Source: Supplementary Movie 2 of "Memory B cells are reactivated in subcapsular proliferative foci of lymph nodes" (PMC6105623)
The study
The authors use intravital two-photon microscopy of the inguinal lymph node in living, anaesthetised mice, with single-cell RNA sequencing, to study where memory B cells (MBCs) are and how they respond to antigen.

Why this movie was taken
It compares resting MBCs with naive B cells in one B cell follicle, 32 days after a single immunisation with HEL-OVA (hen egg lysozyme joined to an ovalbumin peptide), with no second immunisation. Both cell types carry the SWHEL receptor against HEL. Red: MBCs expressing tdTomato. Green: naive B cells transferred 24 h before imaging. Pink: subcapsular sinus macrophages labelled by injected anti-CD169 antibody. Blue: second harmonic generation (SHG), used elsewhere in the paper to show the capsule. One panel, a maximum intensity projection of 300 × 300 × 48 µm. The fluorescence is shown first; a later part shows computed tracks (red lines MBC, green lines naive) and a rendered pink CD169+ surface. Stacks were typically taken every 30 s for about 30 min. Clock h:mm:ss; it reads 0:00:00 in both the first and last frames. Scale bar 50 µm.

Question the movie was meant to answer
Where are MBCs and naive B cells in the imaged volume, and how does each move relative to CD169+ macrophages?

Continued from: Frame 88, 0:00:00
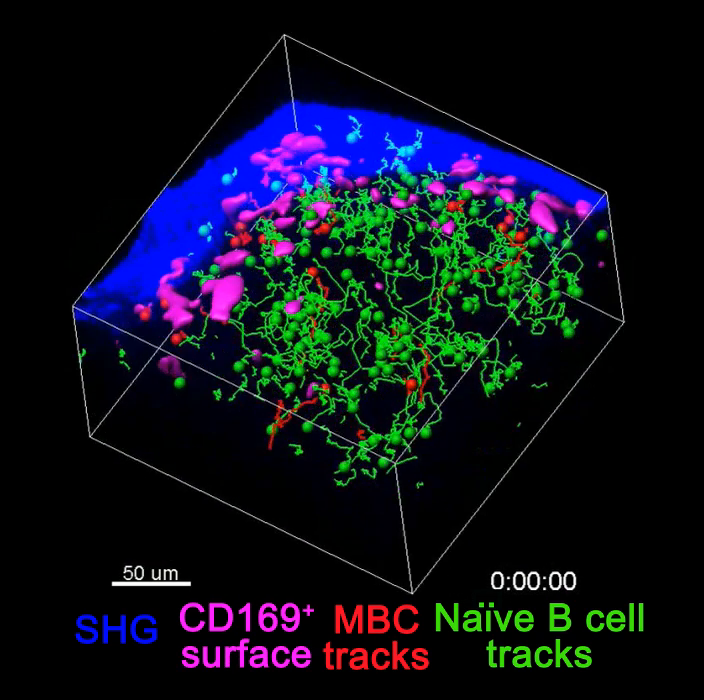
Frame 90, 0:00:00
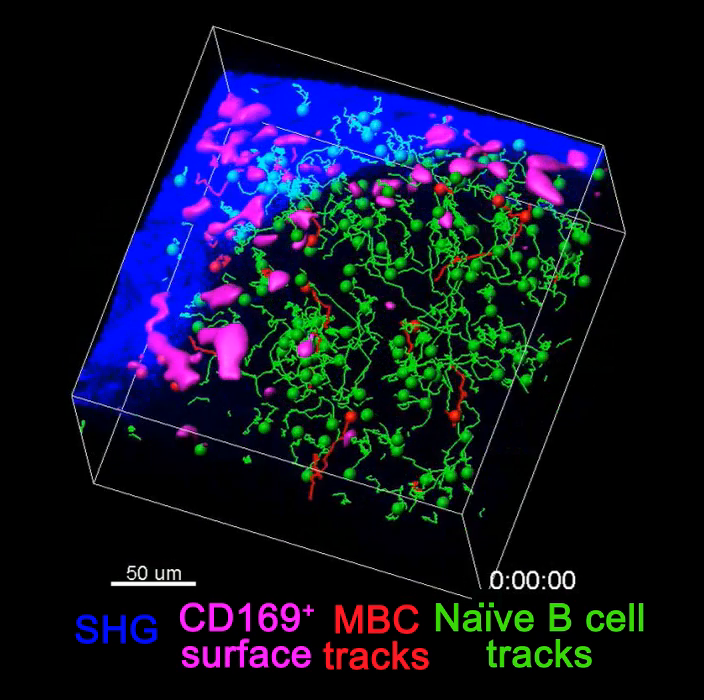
No cell moves, as the clock is still at zero. Turning back toward face-on shows the same border from above and supports a layered arrangement: memory cells that stood clear of the lower macrophage mass slip back beneath its edge. They probably lie just on its follicle side, so the face-on view hides some of the very MBCs closest to macrophages. Part of the upper MBC cluster likewise blends into the CD169+ rendering over the SHG.

Between two upper macrophages, a crooked path of about 25 µm now opens out. It is probably an MBC track, and would mean that an MBC patrols from one macrophage toward another rather than staying on one.

Naive B cells at the same border fan out into a group whose tracks look densely knotted among the macrophages, although cells stacked in depth could exaggerate this. Some may meander locally there, so MBCs may differ in how much of their population is at the border, not in sole access to it.

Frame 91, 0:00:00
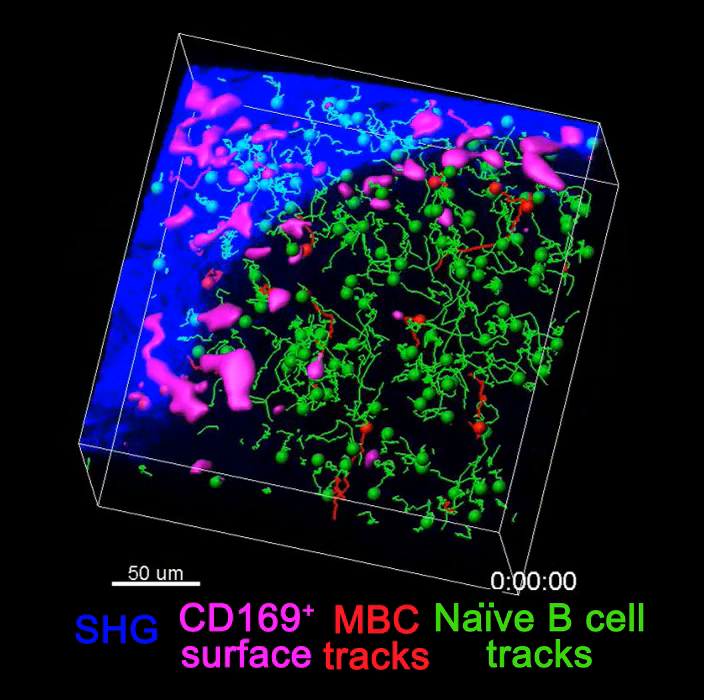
No cell moves, as the clock is still at zero, but turning further toward face-on shows which local clusters are real. The naive B cells grouped over the SHG spread into separate cells and paths, so part of their dense knotting was cells stacked in depth. One naive track just below an upper macrophage stays tightly coiled, however, so naive cells can also dwell at this border.

The MBC with the knotted track and the upper-border MBCs keep their offsets from CD169+ cells, whereas the MBC at the lower mass slips out of sight beneath it, as expected on the follicle side. The mid-follicle MBC now almost meets its CD169+ fragment, recreating a neighbour that oblique views ruled out. Farther from the band, one long path splits into two tracks, so no single MBC made that run. Border association holds better than these interior pairings.

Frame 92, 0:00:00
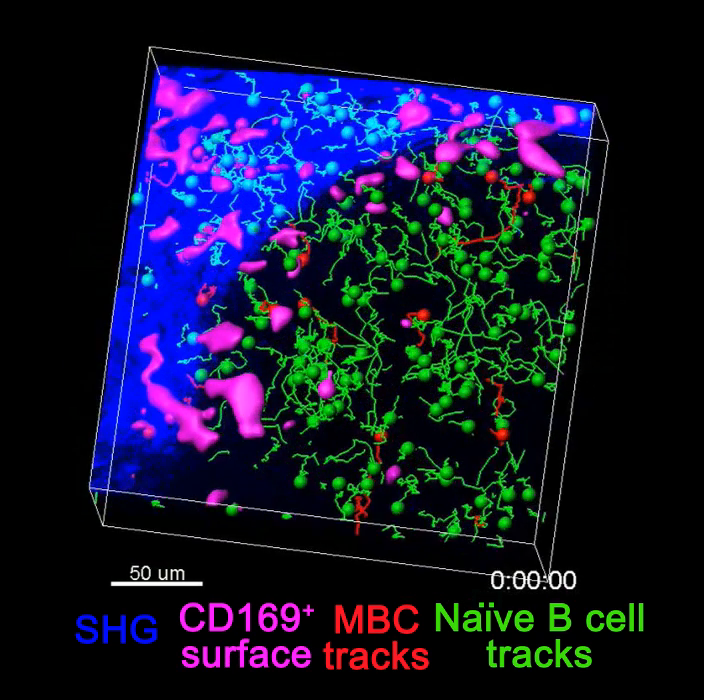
No cell moves, as the clock is still at zero, but turning closer to face-on again separates real neighbours from chance overlaps. The MBC that later enters the naive crowd reappears beside a naive cell that had hidden it, so these two lie at different depths. A naive B cell partly covered by the large lobed macrophage also comes clear of its edge, which weakens any reading of contact there.

The naive crowd again seems to surround its CD169+ fragment, but the tilted views placed that fragment above most of it, so only the crowd's compactness, and not its centre, supports local meandering. The coiled naive track below an upper macrophage keeps its place. The knotted MBC track stays against its patch. Over the SHG, small rounded bodies near MBC paths could be CD169+ fragments or MBCs themselves, so I do not count them as contacts. The capsule MBC still loops about 20 µm from the nearest large macrophage. Both populations can therefore stay local at this border, and for MBCs that does not require a large macrophage alongside.

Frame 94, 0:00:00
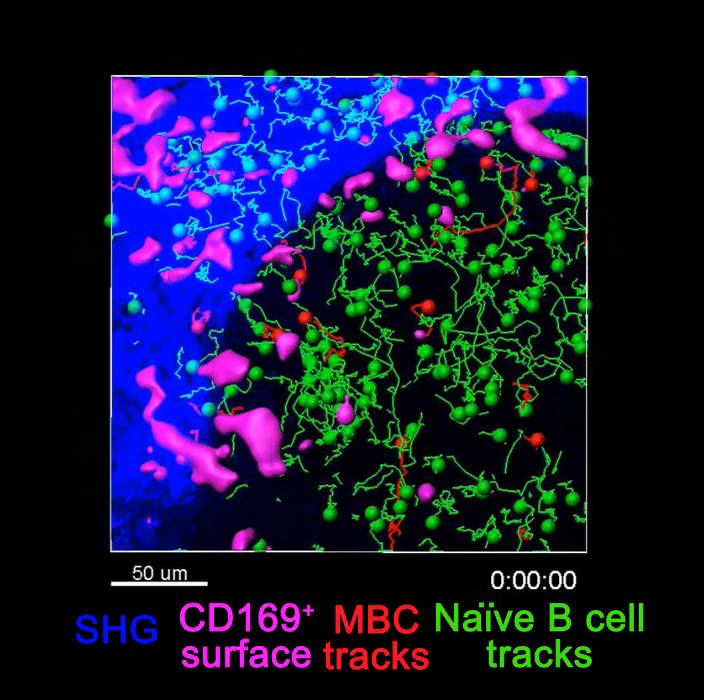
No cell moves, as the clock is still at zero. Back in the face-on view, the resting follicle holds MBCs that tend to start near the CD169+ border but are not fixed to it, and naive B cells that search from the border to deep follicle. Beside the large lobed macrophage, a crooked MBC path of about 15 µm emerges from behind its upper lobe. The tilted views put much of this path tens of micrometres beneath the lobe, so this MBC moved below the macrophage layer and not against that cell.

Farther from the band, the MBC and the looping track below the naive-rich area separate by over 15 µm, confirming that the apparent long run came from two cells. The mid-follicle MBC again stands apart from its CD169+ fragment, while the knotted track keeps to its patch.

Antigen-experienced cells waiting where lymph-borne antigen arrives could speed recall. That remains inference: this is one follicle over about 21 minutes, with no antigen challenge, and contact or retention signals were not measured.

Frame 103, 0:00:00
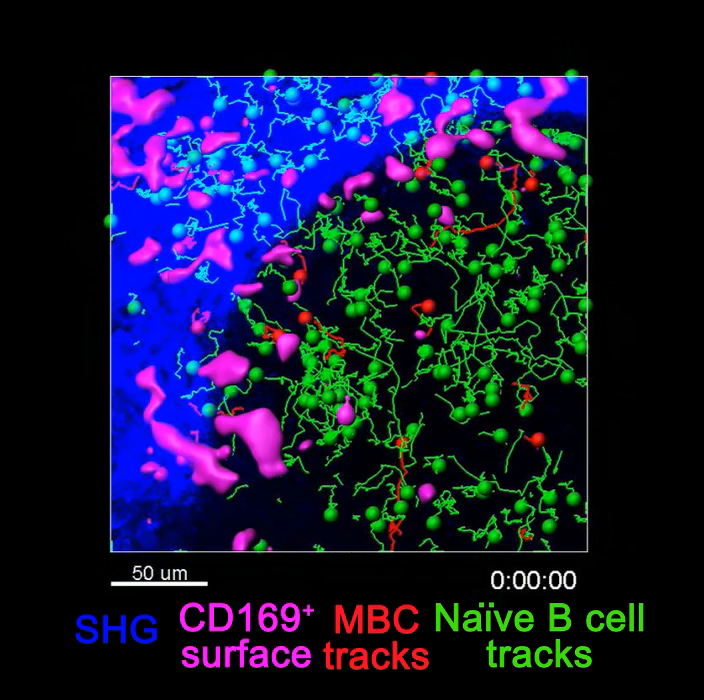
No cell moves in this interval. The clock stays at zero, and the small tilt that returns to face-on shows the same starting moment, so there is no new behaviour to explain. The MBC with the knotted track keeps its offset from its CD169+ patch, the upper-border MBCs stay beside their macrophages and the capsule MBC remains apart from any large one. So slight a turn is only a weak test of depth, and the steeper views remain the better evidence.

The resting picture therefore stands: several MBCs start near the macrophage layer, some patrol locally and others travel inward, while naive B cells search the whole follicle and also use the border. With about seventeen MBCs at the start, counting those that only the tilted views revealed, the bias toward macrophages is a visible tendency and no more. Whether macrophages, chemokines or residual antigen keep MBCs there remains untested here.

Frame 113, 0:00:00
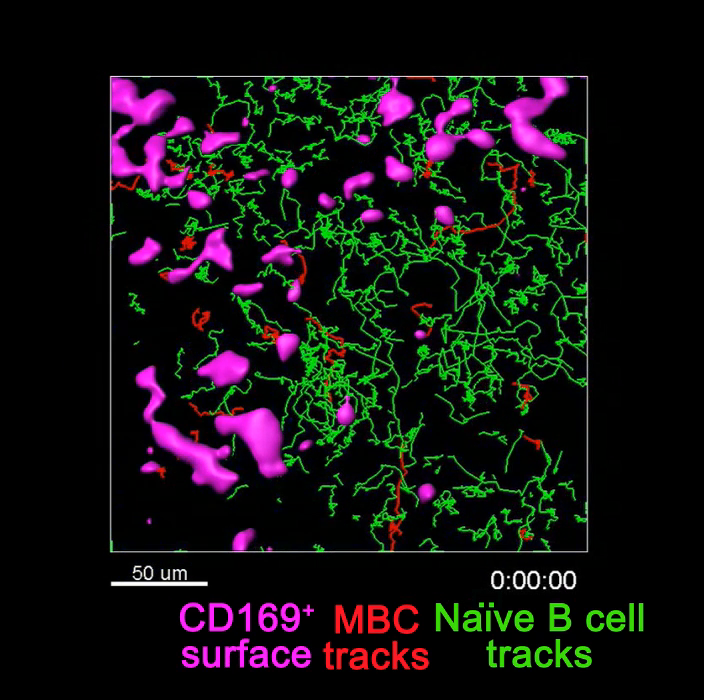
No cell moves, as the clock is still at zero, but removing the SHG and cell markers uncovers MBC paths that had blended with the CD169+ rendering, so more of the MBC population patrols the border region than the earlier views showed. Crooked paths thread between the upper macrophages, and a short path ends at the lower tip of a branched macrophage, probably within about 10 to 15 µm of it. A tight knot looks close to the same cell, but the tilted views placed its MBC roughly 30 µm or more beneath, so local turning also happens below the sheet. Several small rounded bodies over the SHG vanish with the markers, so they were MBCs and not CD169+ fragments.

The capsule MBC's loop still lies apart from any large macrophage. Around the lower macrophages, several short MBC paths occupy a zone with few naive tracks, although some run well below the macrophages, whereas naive cells crowd the upper border and interior. This strengthens the MBC bias toward the macrophage layer, although one cell can leave several tracks, and long inward MBC paths remain. What holds MBCs there is still untested.

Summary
In this resting follicle, 32 days after immunisation, MBCs tend to lie near the CD169+ macrophages where lymph-borne antigen would arrive, while naive B cells search more widely. At 0:00:00, about six of nine readily visible MBCs lie near CD169+ signal, and tilted views later raise the starting count to about seventeen; naive cells occupy border and interior. By 0:09:60 naive cells have rearranged almost everywhere, several MBCs stay within micrometres of their starting points, and one MBC far from the band has run about 45 µm. By 0:19:60 one MBC has left its CD169+ patch and crawled about 35 µm across the follicle, diving roughly 40 µm deeper by the end of its track, while another has moved locally along a macrophage. Replayed tracks show MBCs pausing, patrolling, leaving and appearing at the border, so the bias persists while individual cells change. After the clock resets, turning the volume adds depth rather than time: the macrophages form a curved sheet, many border associations hold, and several interior pairings prove to be chance overlap. Waiting near antigen entry could speed recall, but no challenge was given here.

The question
Partly. MBCs are biased toward the CD169+ sheet, many at it or on its follicle side, although several lie 30 to 60 µm deeper; naive B cells occupy the whole volume, including the border. At the starting moment the typical MBC lies about 20 µm from the nearest rendered macrophage and the typical naive cell about 33 µm; roughly two in five MBCs but one in five naive cells are within 15 µm. These are estimates: the rendered box is about 250 × 250 × 140 µm by its own scale bar, not the stated 300 × 300 × 48 µm, and five MBCs were found only in tilted views; without them one MBC in three is that close. Many border MBCs make short, crooked or knotted paths, but others travel inward, one loops about 20 µm from any large macrophage, and one knot sits well below the sheet. Naive cells mostly meander widely, though some coil locally. The early fluorescence, the tracks at 0:06:24 and 0:16:17 and the steep views show this best. The movie gives no speeds or contact times. One follicle, few MBCs, cells leaving the depth and a drift of about 4 µm prevent a firm comparison.

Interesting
First, one MBC runs nearly straight for about 45 µm in six minutes, about 7 µm/min, while others knot locally. That is an ordinary speed for a follicular B cell (naive cells about 8 µm/min in PMC9627044), so straightness is the unusual part. Individual MBCs may switch between relocation and scanning, or distinct subsets may exist. I am fairly sure of the run, but less sure about its stop, because it ends beside a second MBC signal. Longer imaging, drift correction and turning analysis would test this.

Second, naive cells crowd beneath a CD169+ fragment that is level with the macrophage sheet, and one MBC crawls into the crowd 30 to 50 µm below that fragment. Contact with the fragment is therefore unlikely to draw the MBC there; a shared stromal or chemokine niche is possible, and so is chance. Confidence is moderate for the crowd, low for its cause. Staining stroma, labelling CXCL13 and comparing against randomised positions would test it.

Third, the lower macrophages have several short MBC paths but few naive tracks, unlike the upper border. Macrophage regions may differ in residual antigen or retention cues, though uneven depth sampling could mimic this, and some of these paths run well below the macrophages. Confidence is low. More follicles, labelled antigen and macrophage depletion would help.

